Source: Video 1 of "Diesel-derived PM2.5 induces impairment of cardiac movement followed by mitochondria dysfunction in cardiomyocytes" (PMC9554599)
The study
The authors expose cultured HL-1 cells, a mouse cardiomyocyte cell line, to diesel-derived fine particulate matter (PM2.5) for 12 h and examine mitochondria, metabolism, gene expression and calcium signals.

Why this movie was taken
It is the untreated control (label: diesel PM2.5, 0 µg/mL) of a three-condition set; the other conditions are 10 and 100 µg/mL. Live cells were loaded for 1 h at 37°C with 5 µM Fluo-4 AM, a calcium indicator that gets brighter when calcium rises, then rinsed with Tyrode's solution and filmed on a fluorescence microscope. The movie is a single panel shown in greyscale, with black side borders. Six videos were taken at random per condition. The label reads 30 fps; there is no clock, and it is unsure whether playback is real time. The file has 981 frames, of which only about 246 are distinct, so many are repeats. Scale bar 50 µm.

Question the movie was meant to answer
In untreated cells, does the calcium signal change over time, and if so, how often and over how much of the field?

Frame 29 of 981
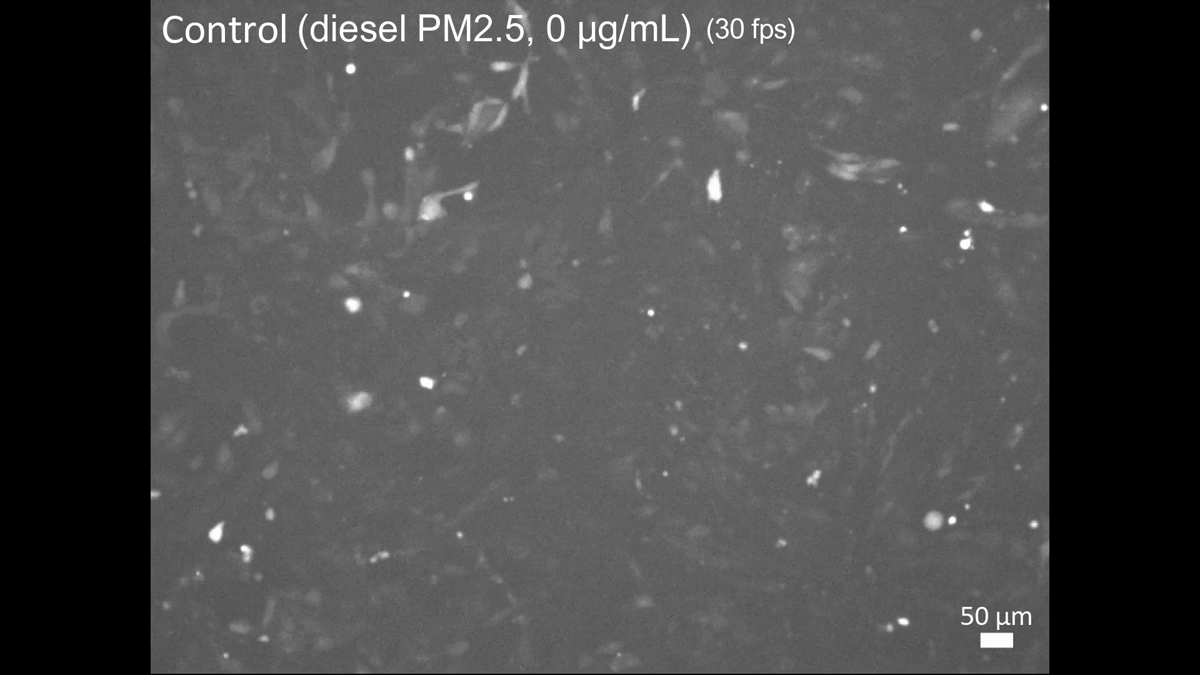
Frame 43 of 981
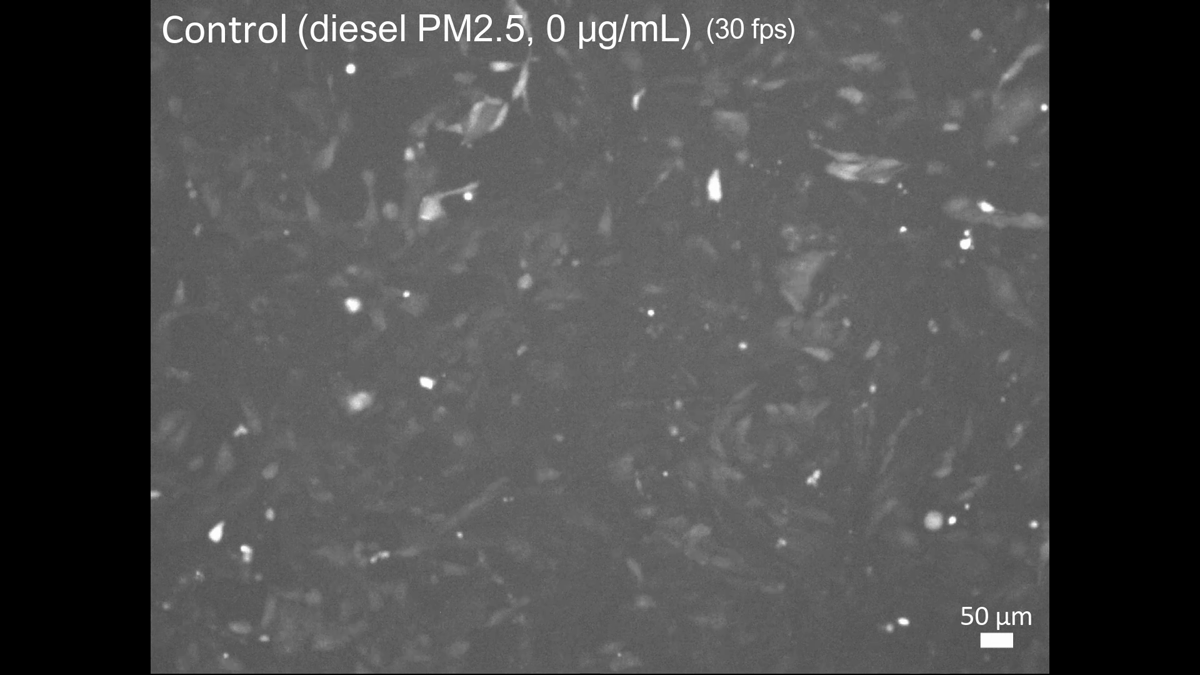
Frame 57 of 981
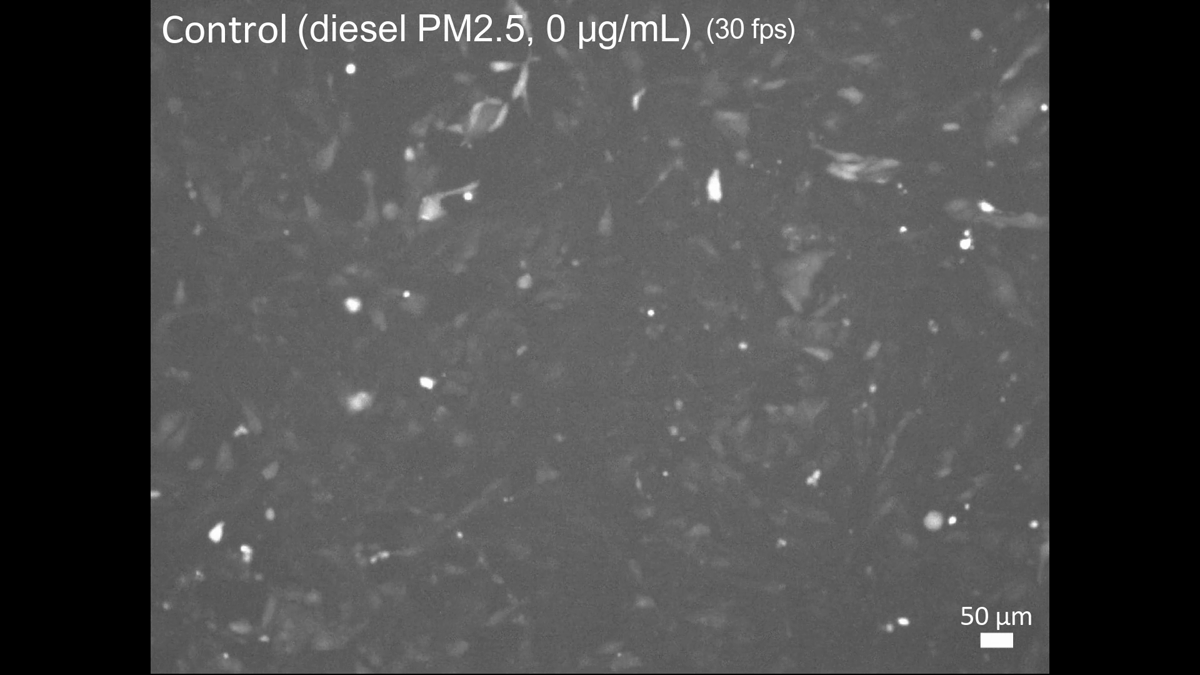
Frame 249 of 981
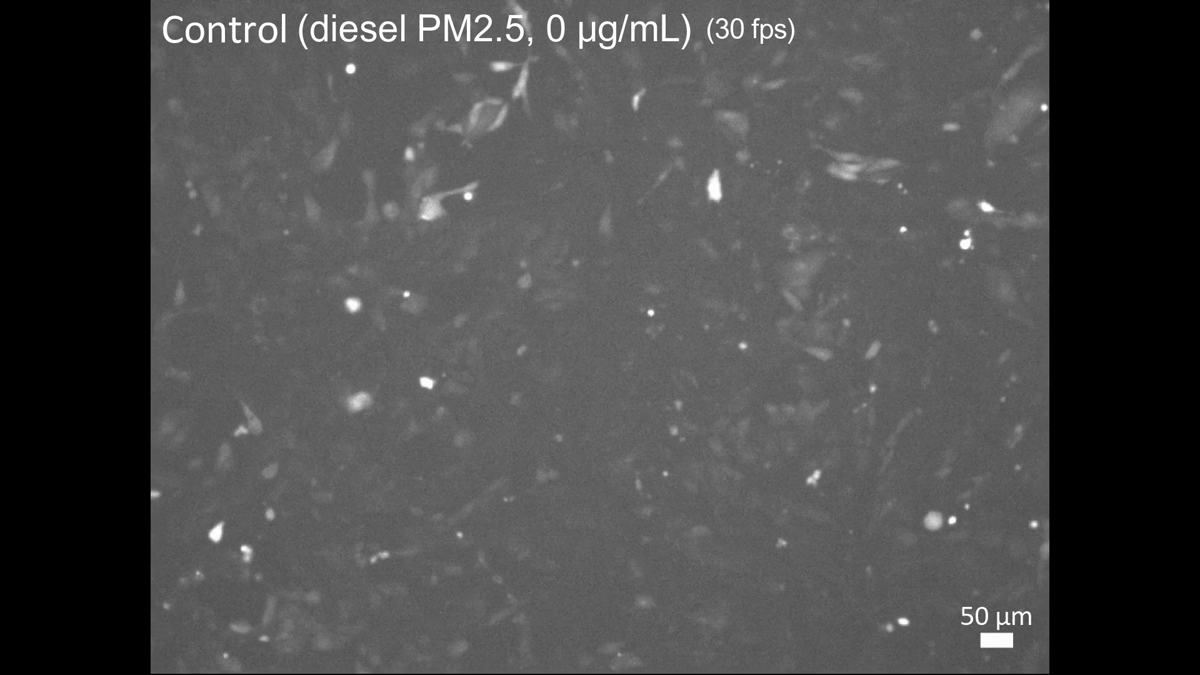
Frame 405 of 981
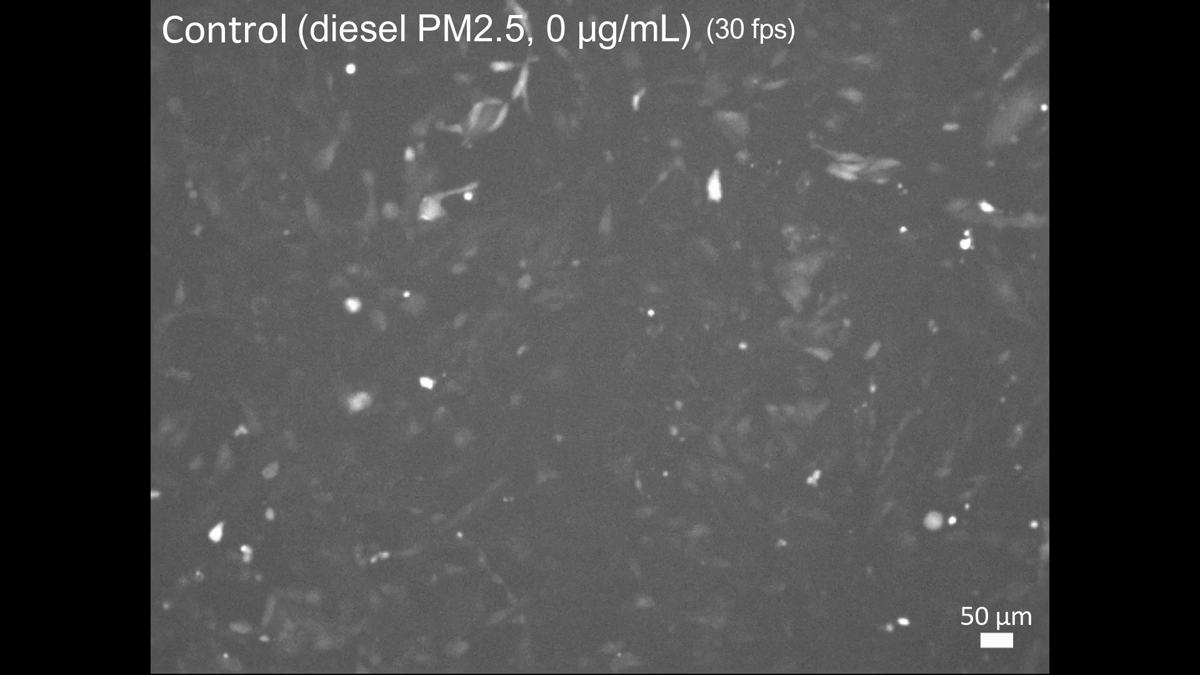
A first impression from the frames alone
The recovery time at which the main beat can capture the patch can be bracketed. Main beats arriving about 9 to 14 frames after the patch's own firing do not produce an early patch beat (for example patch 374 then main ~388, 601 then ~610, 877 then ~888). Those arriving about 20 to 25 frames after it are followed by an early patch beat (419 then ~443, 646 then ~666, 919 then ~940). This suggests a recovery boundary of very roughly 15 to 20 frames, or 0.5 to 0.7 s if real time. The pair near 81 and ~100 lies close to the boundary and gave no clear capture, so the boundary may vary. After two captures the next patch interval is about 49 to 50 frames, its usual value, as expected if the pacemaker is fully reset rather than protected. Timings are from the frames; refractoriness and reset are inferences.

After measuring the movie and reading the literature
Main beat sometimes triggers neighbouring heart-cell patch early
In one dish of untreated heart-like cells, the edge of a small, faster-beating patch fired early, just after the main group's wave reached it, in 3 of 20 patch intervals (plus one doubtful case), but the waves that seemed to fail do not give a clean recovery time because they arrived differently after a recent patch beat.

What cannot be tested comes first: the movie shows calcium, not voltage, nobody stimulated the cells at chosen delays, and there is one control field. Refractoriness, reset and coupling are therefore inferences. Neither of the two treated movies repeats the effect.

HL-1 cells beat by themselves, and a sheet need not share one pacemaker. Here an upper-left patch fires 21 times while the rest of the field fires 17 times. The rate matches the paper's 30.7 signals per minute, so playback is near real time, with about 0.13 s per distinct frame.

The first reader proposed that a main beat captures the patch only after 15-20 frames of recovery. The listed timings are broadly right. In 3 of 20 patch intervals the patch edge facing the main field fires after 31-33 frames, against 41-56 in the others, and before the patch's left side. This survives other onset thresholds and glare subtraction; a fourth, fused case is less secure. The four beats are the only ones within 7 frames of the neighbouring tissue firing (order test p<0.001 and p=0.007), and averaged maps show the main wave running into the patch. Interval length alone would not convince: p=0.09. Reversed order alone would not either, since Video 2 shows it without any link to its neighbour.

Timed from the main group, 0 of 9 beats at 1-15 frames captured and 4 of 4 at 17-19 did or fused. That looks like the reader's boundary. But something else switches at the same point. In those 9 beats the tissue between the two regions lit 3-7 frames after the main start; in the other 8 it took 9-13 (p=0.0005 and 0.018), while a control site on the far side did not change. A recent patch beat thus goes with a different passage of the main wave, perhaps fusion, though I could not see spread outward from the patch. The apparent failures are not clean tests of a recovering patch. Timed locally, the bracket is 22-30 frames. Patch beats before the clear captures were also weak, a second confounder.

Full reset is only suggested. Far-left captured intervals (41 frames) are no shorter than some uncaptured ones, and the far-left cells show no phase dependence. The edge may be captured while the pacemaker fires nearly on time.

The paper plots rate and area only; its supplement has no calcium timing. Phase-dependent triggering with conduction delay is known modulated parasystole. HL-1 action potentials near 44 ms make a poor junction likelier than slow cell recovery (inference).

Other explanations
1. True refractory limit of 15-20 frames, 20%. FOR: 0 of 9 at 1-15 frames, 4 of 4 at 17-19. AGAINST: delay from main start to intervening tissue is not constant and switches at the same 15-17 frames, so recovery and arrival cannot be separated.
2. Edge only is captured while the far-left pacemaker fires by itself, 35%. FOR: far-left captured intervals not short; far-left p=0.44. AGAINST: middle-patch captured intervals 36.6-37.8 are the three shortest, but next is 41.2, one sample away.
3. Weak preceding patch beat, not delay, permits capture, 30% as co-factor. FOR: middle-patch amplitude before the 3 captures 0.60, 0.51, 0.77 of median. AGAINST: 0.90 before the fused case; confounded with phase.
4. Independent clocks, chance, 10%. FOR: interval-only p=0.09-0.10; no coupling in 2 of 2 other movies. AGAINST: order test p<0.001 and 0.007; transit-delay test p=0.0005 and 0.018.
5. Repeated frames, glare or onset definition, under 5%. The 3 cases survive glare subtraction and thresholds of 30, 50 and 70%.

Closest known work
NEAREST: PMC12900431 (opened in passages): phase-response curves of human stem-cell cardiomyocyte spheroids and a modulated-parasystole model. Same: near a discontinuity phase a stimulus either delays or triggers the next beat; conduction delay into the focus must be included. Differs: light stimuli, human spheroids and ECGs. Left as new here: only that such an interaction is visible between two spontaneous regions in one HL-1 control field, with a transit delay of the main wave that switches after a recent patch beat.
PMC3938655 (opened in passages): HL-1 clones, action potential about 42-44 ms, partial refractoriness suspected above 4 Hz, conduction 4-41 mm/s; no two-focus interaction. It makes 0.5-1 s of ordinary cell refractoriness unlikely (inference).
PMC517946 (opened in passages): cultured rat myocytes joined by channels synchronise; full synchrony, not intermittent capture.
PMC4452796 (opened in passages): spatial instability of spontaneous rat monolayers; no recovery bracket in passages read.
PMC7417656 (opened in passages): re-entry in HL-1 sheets.
PMC12666964 (abstract only): clinical parasystole with entrance block and fusion.

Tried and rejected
Interval-only shift and reshuffle tests: p=0.09 and 0.10. Phase dependence at far-left (0.44), left (0.076) and middle (0.065) patch: not significant. Main lead area on patch phase: p=0.053. Videos 2 and 3, regions and boundary sites: all p 0.09-0.94. Reversed edge order as a stand-alone sign: rejected, as Video 2 has it without coupling. Transit-delay grouping that used the tissue's own onset: partly circular, replaced. Outward spread from the patch in altered beats: not resolved. Separating delay from preceding amplitude or interval: impossible with 4 cases.

